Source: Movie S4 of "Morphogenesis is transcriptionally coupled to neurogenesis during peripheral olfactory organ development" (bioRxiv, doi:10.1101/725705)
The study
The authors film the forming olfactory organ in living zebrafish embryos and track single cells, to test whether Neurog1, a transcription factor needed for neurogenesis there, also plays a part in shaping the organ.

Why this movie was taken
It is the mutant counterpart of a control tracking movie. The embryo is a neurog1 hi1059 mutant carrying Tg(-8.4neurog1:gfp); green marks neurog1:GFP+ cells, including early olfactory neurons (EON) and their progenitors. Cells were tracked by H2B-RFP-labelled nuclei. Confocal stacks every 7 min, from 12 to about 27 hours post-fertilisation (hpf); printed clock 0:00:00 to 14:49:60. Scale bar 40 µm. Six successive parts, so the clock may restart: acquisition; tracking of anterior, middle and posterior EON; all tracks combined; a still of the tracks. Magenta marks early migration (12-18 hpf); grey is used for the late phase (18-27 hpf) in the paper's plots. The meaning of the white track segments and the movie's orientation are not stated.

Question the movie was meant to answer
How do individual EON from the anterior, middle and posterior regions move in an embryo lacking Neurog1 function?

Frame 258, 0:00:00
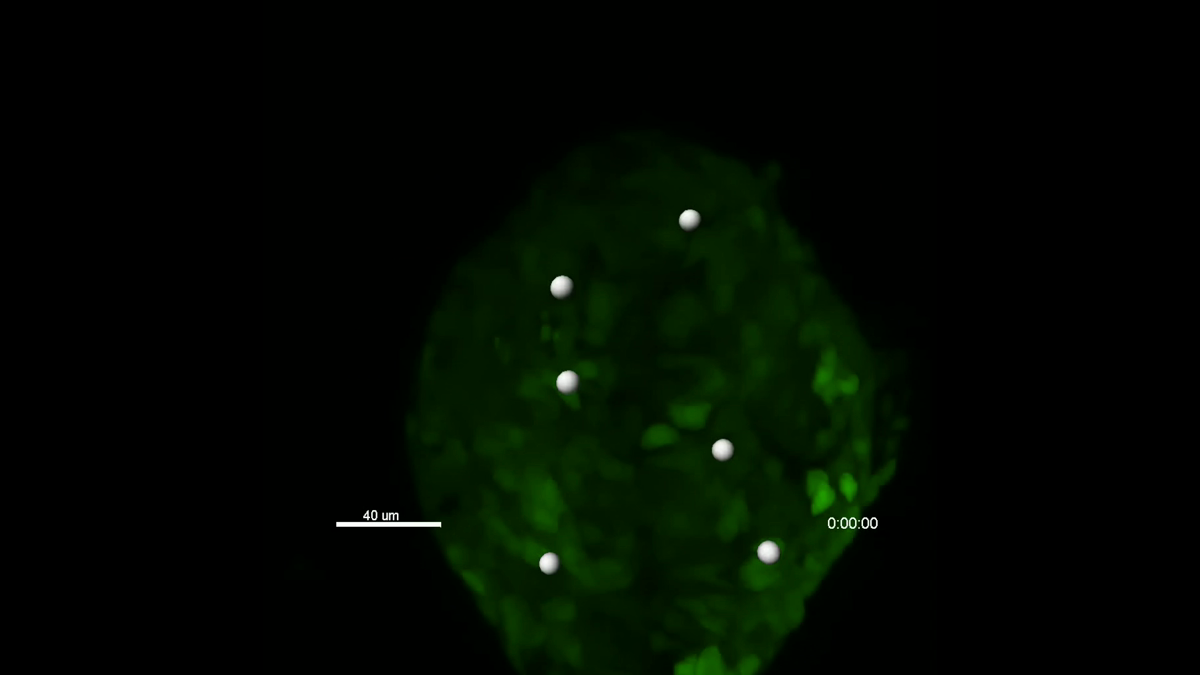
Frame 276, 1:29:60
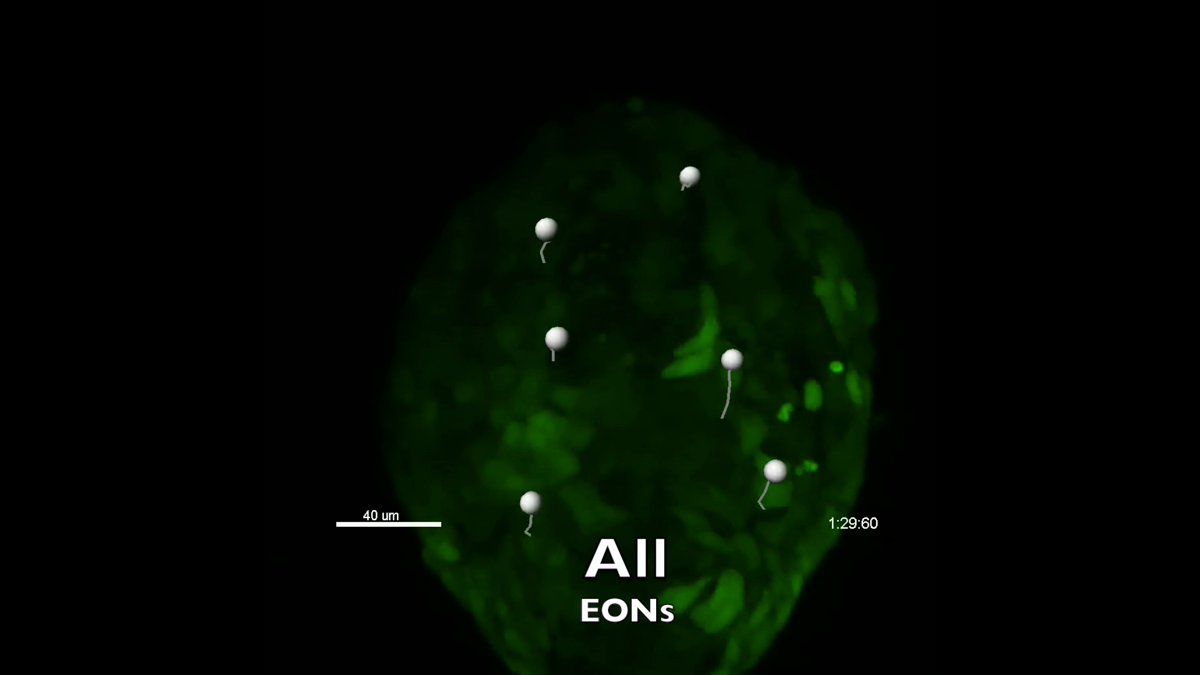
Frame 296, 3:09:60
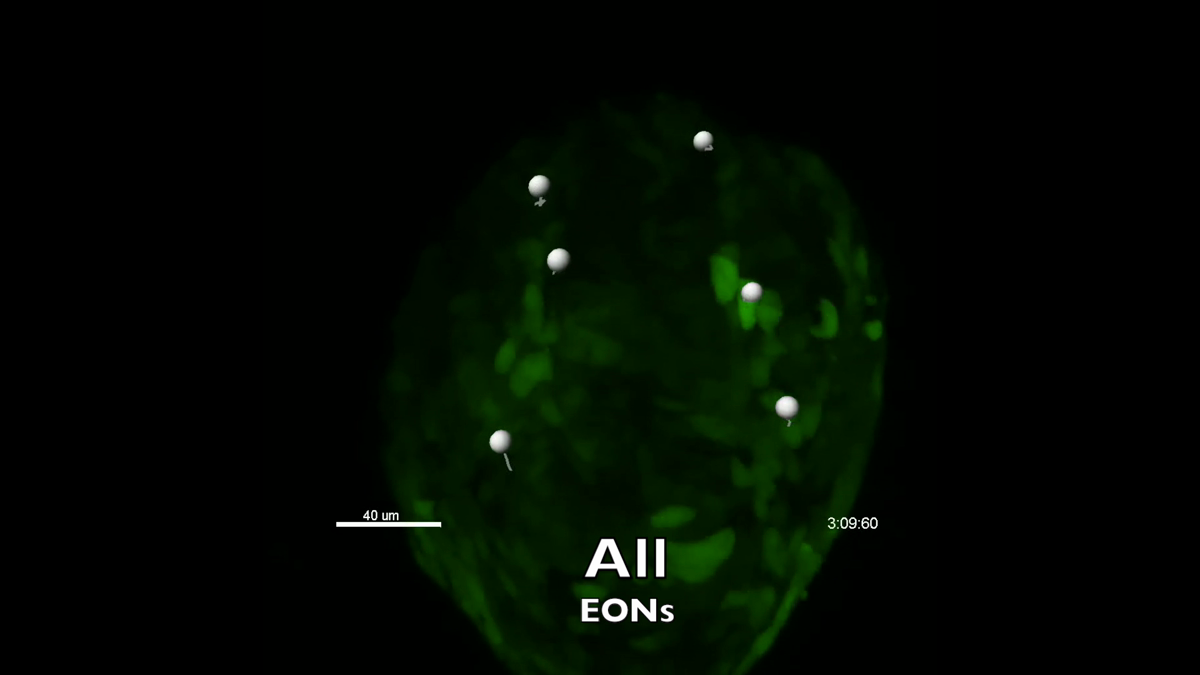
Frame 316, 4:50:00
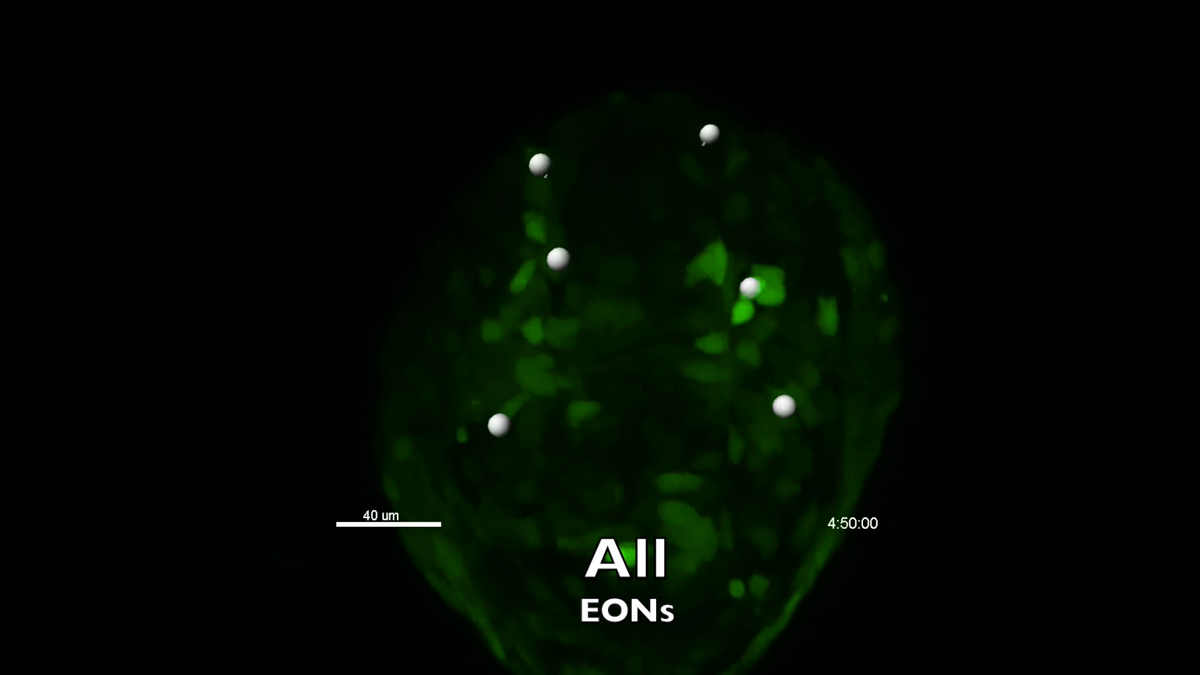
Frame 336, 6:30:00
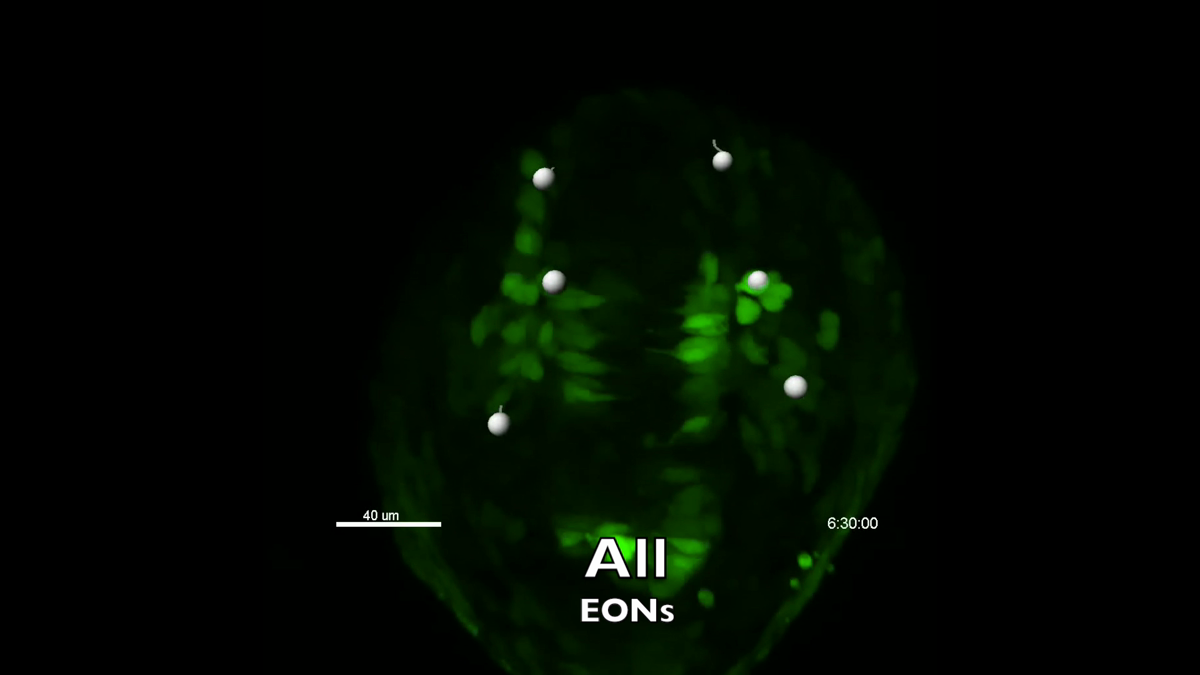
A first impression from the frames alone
Anterior–middle spacing shrinks to the same fraction on both sides despite very different starting gaps. Read by eye from the first and last all-tracks frames, the anterior–middle distance along the head falls from about 37 to 10 µm on one side and about 88 to 25 µm on the other. Both end at roughly 0.27 of the start. Middle–posterior gaps shrink less, to about 0.46 and 0.66, and front-to-back order is kept on both sides. Cells simply running to a target and packing would not be expected to scale with starting distance. Inference: without Neurog1 the front half of the field may contract like a tissue under graded strain, with little neighbour exchange, while the rear half contracts less. Six cells in one embryo could match by chance.

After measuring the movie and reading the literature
Matching shrinkage on both sides looks like coincidence
In the one filmed fish embryo lacking Neurog1, the gap between the tracked front and middle nose-forming cells ends at about a quarter of its starting size on both sides, but the two sides get there by different routes and one control embryo shrinks by a similar average amount, so the match is most likely chance on top of ordinary convergence.

The olfactory organ forms when two long strips of progenitors, one on each side of the head, shorten into compact cups. The first reader noticed that in a neurog1 mutant the distance between the tracked anterior and middle cell ended at about the same fraction of its start on both sides, although the starting distances differed more than twofold.

What would decide whether this is a tissue-like strain, dense tracks in several mutants, cannot be run: one mutant embryo with six tracked cells is available.

The endpoint measurement is right. I find 36.6 to 9.1 µm on the left (0.25) and 88.0 to 24.4 µm on the right (0.28), with rear gaps shrinking to 0.46 and 0.66. Order is kept in 179 of 179 frames, and tilting the head axis changes little.

The biological reading is not supported. The two sides do not share a history: by 6 h the left gap is 1.14 of its start and the right 0.65, and they differ by more than 0.25 in 60 of 179 frames. Counting from 6 h gives 0.22 against 0.43. Stronger contraction in front than behind holds on the right (178 of 179 frames) but on the left in only 84. The final left gap is about one cell wide, so choosing a neighbouring cell would change the ratio widely.

In the control embryo, 12 cells map from start to end with the same overall slope, 0.38, and average front gaps shrink to 0.43 and 0.37. One of 16 control pairings agrees within 0.03; a random-placement model gives 5.5%. These odds are low but not remarkable when several ratios could have been chosen. Roughly order-keeping convergence gives scaling on average, whether cells move actively or are carried.

The paper already plots organ length falling to about 0.40 in mutants (Fig. S1B); both sides here give 0.39. Its control value, about 0.28, is lower than my control slope, a warning that a few tracked cells do not represent the field. Breau and colleagues reported convergence with short-range mixing in normal embryos.

One result leans the other way: the mutant's six cells fit one line more tightly (R² 0.96) than any of 64 equal-sized control subsamples (at most 0.95), and no single cell carries that fit. The lack of swaps adds nothing, since 48 of 64 control subsamples also have none. Depth, mechanical cause and variation between embryos are untested. On present evidence this is ordinary convergence plus coincidence.

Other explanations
1. Tissue-like graded contraction in the mutant (reader's idea): about 8%. For: 6 of 6 cells near one line; order kept in 179 of 179 frames; right side shows stronger front contraction in 178 of 179 frames. Against: left side does so in only 84 of 179; over 0-6 h the left front gap widened (1.14) while the right narrowed (0.65); the control has the same overall slope.
2. Less cell mixing in the mutant than in siblings: about 8% (may coexist with the best explanation). For: mutant R² 0.96, no swaps. Against: with equal sampling, 48 of 64 control subsamples also have no swap; control swaps between regions are 1 of 24 pairs, against 0 of 6 in the mutant; the other two control swaps are within a region, where the mutant has no pair. Control linking had 14 missed detections, so identities within pairs carry some risk.
3. Display or projection effect: about 5%. Gaps are differences, so drift cancels, and in-plane tilt hardly matters. Change of head pitch is untested because depth is not available.

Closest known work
Nearest: PMC5561127 (Breau 2017; passages opened). Same: in normal embryos both ends converge on the centre, the field shrinks along the head axis, and initial neighbours move together with only short-range intermixing. Differs: no neurog1 mutant and no gap ratios in the passages read; it finds convergence to be active.
PMC11666240 (Tignard 2024; passages opened): coalescence summarised, laminin mutant; different gene and question.
Source preprint 10.1101/725705 (opened): relative organ length in the same mutant (Fig. S1B).
Left as new: only the gap ratios of one embryo and the final-against-initial fit, neither of which establishes a new effect.

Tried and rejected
Nearest-object tracker lost markers when trails merged and a short-radius tracker lagged the middle cells at 1-2.3 h; both middle-cell time courses were replaced by assignment linking and checked against frames. The first two control linkings stuck some markers; their control statistics were replaced by a check. Head tilt rejected as cause of the match. Fewer swaps as evidence of less mixing rejected after equal-sampling test.

